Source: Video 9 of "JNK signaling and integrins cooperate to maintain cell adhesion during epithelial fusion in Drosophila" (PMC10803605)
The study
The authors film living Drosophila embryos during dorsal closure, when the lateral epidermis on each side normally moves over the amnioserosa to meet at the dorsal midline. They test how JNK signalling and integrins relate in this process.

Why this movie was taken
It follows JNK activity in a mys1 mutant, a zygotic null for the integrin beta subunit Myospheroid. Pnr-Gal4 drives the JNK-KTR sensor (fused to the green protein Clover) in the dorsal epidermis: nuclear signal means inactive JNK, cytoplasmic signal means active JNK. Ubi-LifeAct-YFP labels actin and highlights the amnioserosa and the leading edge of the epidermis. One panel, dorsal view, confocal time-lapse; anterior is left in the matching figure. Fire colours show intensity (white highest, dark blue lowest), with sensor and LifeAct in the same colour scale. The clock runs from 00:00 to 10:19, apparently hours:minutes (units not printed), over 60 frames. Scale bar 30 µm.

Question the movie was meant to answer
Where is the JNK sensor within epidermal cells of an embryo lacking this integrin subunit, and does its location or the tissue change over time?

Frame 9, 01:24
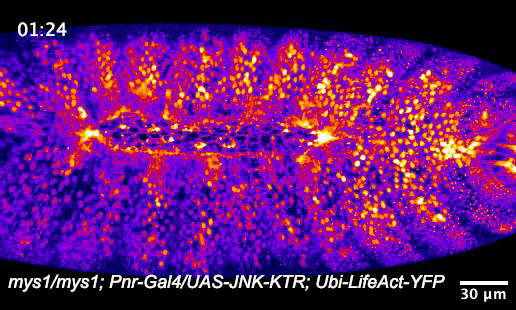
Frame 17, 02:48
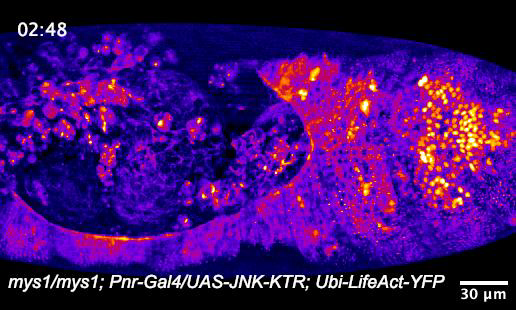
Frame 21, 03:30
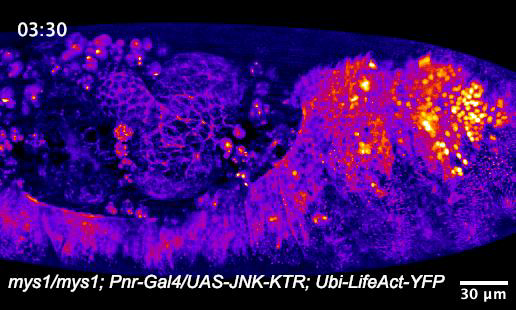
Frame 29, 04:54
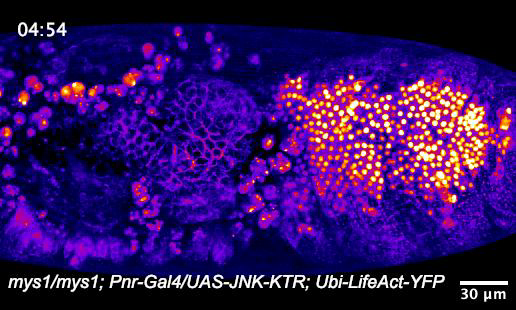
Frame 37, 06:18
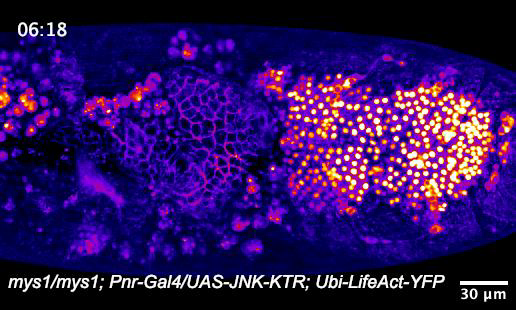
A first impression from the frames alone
JNK apparently shuts off in an ordered rear-to-front, flank-to-flank sequence beside an open wound. Seen: diffuse signal reaches into the rear patch by about 03:09, then nuclei return in the rear block (03:40-03:51), next in one half of the front block (04:01-04:12), and last in its other half (04:22-04:43). The nuclear state then lasts to the end. Inference: recovery may follow distance from the wound, release of local tension, or segment-level Puckered feedback. An unclosed wound does not keep the sensor cytoplasmic.

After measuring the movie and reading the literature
Torn fly skin resets stress sensor in order
In one fly embryo whose back skin tore open, a sensor of the stress enzyme JNK returned to the nuclei of two surviving skin patches within about an hour, the patch farther from the hole first and one side before the other, although the hole never closed.

First, what is missing: there is one embryo, no depth information, and no second reporter. I could not show that nuclei exclude the sensor in its diffuse phase. The cause of the pattern is untested.

When closure fails in an embryo lacking the beta integrin Myospheroid, the amnioserosa tears away and the sensor becomes diffuse in the flank. The main text calls the activity sustained, and Figure 4J stops before recovery. The supplement caption adds that JNK is switched off late. The question was whether shut-off has an order.

It does, between regions. I inverted the Fire colours, tracked 294 nuclei and measured local nuclear contrast. In the two blocks 163 of 219 nuclei met a full loss-and-regain criterion; 56 did not. Median return was frame 21.9 (rear upper), 23.6 (rear lower), 24.1 (front upper) and 26.6 (front lower). Of front nuclei with a full cycle, 72 of 85 returned after the rear median, and a lower-flank nucleus was later than an upper one in about four of five pairs. At frame 24, 57 of 65 rear-upper but 4 of 46 front-lower nuclei were visible. Wild-type Movie 8 shows no such dip.

The pattern is looser than it looks. A tilted plane explains 84% of pooled times but about a third of single-nucleus times. Loss and return run in opposite order between blocks, but not within them. The hindmost region is mostly unchanged, though 12 of 46 nuclei there met the criterion.

Is the sensor really moving? For: nuclear and diffuse blocks adjoin in one frame, and the lower front block brightens while its nuclei are missing. Against: integrated brightness dips by about 15-25%, and one tracked lateral field partly follows the rear block; two others do not. Sheet height stays a serious rival.

Tension is a guess. The lower-left strip outlasts the upper one, and stretch activates JNK in cultured fly cells, though through integrins (PMC3236745), which this embryo lacks zygotically. Wound distance predicts return almost as well as that flank (rho about -0.59 against -0.62), and area change does not predict it. Segmental Puckered feedback fits poorly with a midline-only reporter in another mys embryo. A developmental switch-off could set the timing.

So the end state is in the source; what is left as new is the order, in one embryo. The practical point is that 'at all stages' in the Figure 4 legend does not describe the whole movie, and the open hole alone did not keep the sensor diffuse.

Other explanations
1) Height, tilt or focus (about 30%). For: brightness not conserved; exclusion unproven; fixed lateral boxes lose fine texture in the same frames (0.20 at f16 to 0.11 at f21), though the moving patch enters them later; a tracked field below the rear block is low at f19-24 (0.10-0.14) and rises to 0.19 at f25. Against: another tracked lateral field keeps its spots (0.26-0.34 at f19-24) and one below the middle shows no matching dip and return; the half nearest the visible edge returns first; rear return precedes the downward shift after f26. 2) Developmental switch-off near the end of closure or cuticle secretion (about 20%; could set timing). For: wild type ends nuclear; actin puncta fade in mys Movie 5. Against: gives no obvious reason for the flank order. 3) Segmental Puckered feedback (about 8%). For: step of about 3.6 frames between lower halves of the blocks. Against: in mys Movie 11 and Image 4 the rear puc reporter is a narrow midline row (other embryo, slow GFP). 4) Dying cells (about 10%). For: very bright nuclei in a detached sheet. Against: nuclei stay discrete for over 5 h; rear epidermis persists in Movies 5 and 11. No death marker here; Image 3 marks apoptosis in a mys embryo but does not show this stage or patch identifiably. 5) Bleaching, saturation, display scaling: cannot order neighbouring blocks; saturation compresses late contrast. Rivals overlap and do not sum to one.

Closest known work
Nearest: PMC10803605 (source, opened): same movie, late switch-off stated in the caption, and wild-type leading edge switches off when the sheets meet. Left as new: the order between two blocks and between flanks, in one embryo. PMC3236745 (opened, passages): static stretch activates a JNK FRET sensor in cultured fly cells, integrin-dependent; no epithelial recovery order, and its integrin dependence is a point against simple tension control in a mys null. PMC10713690 (opened, passages): Puckered feedback on JNK in embryonic neurons; no spatial switch-off in passages read. Abstract openings only: PMC9167624 (ERK translocation sensor in Drosophila), PMC11449448 (JNK in pupal wing wound behaviours), PMC4220000 (JNK-dependent apoptosis in embryos).

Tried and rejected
Nuclear exclusion: dark-spot counts and patch correlations gave no contrast inversion; not claimed. Strict reversal of the loss order: fails within blocks; narrowed to between blocks. Smooth wave at about 1.3 µm/min: rests on pooled data (plane R2 0.84, unpooled 0.32-0.37); dropped as a claim. Lower-left flank as best predictor (pooled rho -0.91): nearly equal to wound distance unpooled; weakened. 'Hindmost cells never change': 12/46 met the cycle criterion; narrowed. Column bins along the body were not monotonic (f26.2, 26.5, 26.0, 23.3, 24.2, 23.0, 22.4; mixed rows and bright clusters). Local area change: no clean link. Fixed lateral focus boxes: contaminated, repeated with tracked boxes, mixed result. Movie 5 actin puncta: weak gradual decline. Eight searches, titles and abstracts only, found no published recovery order.

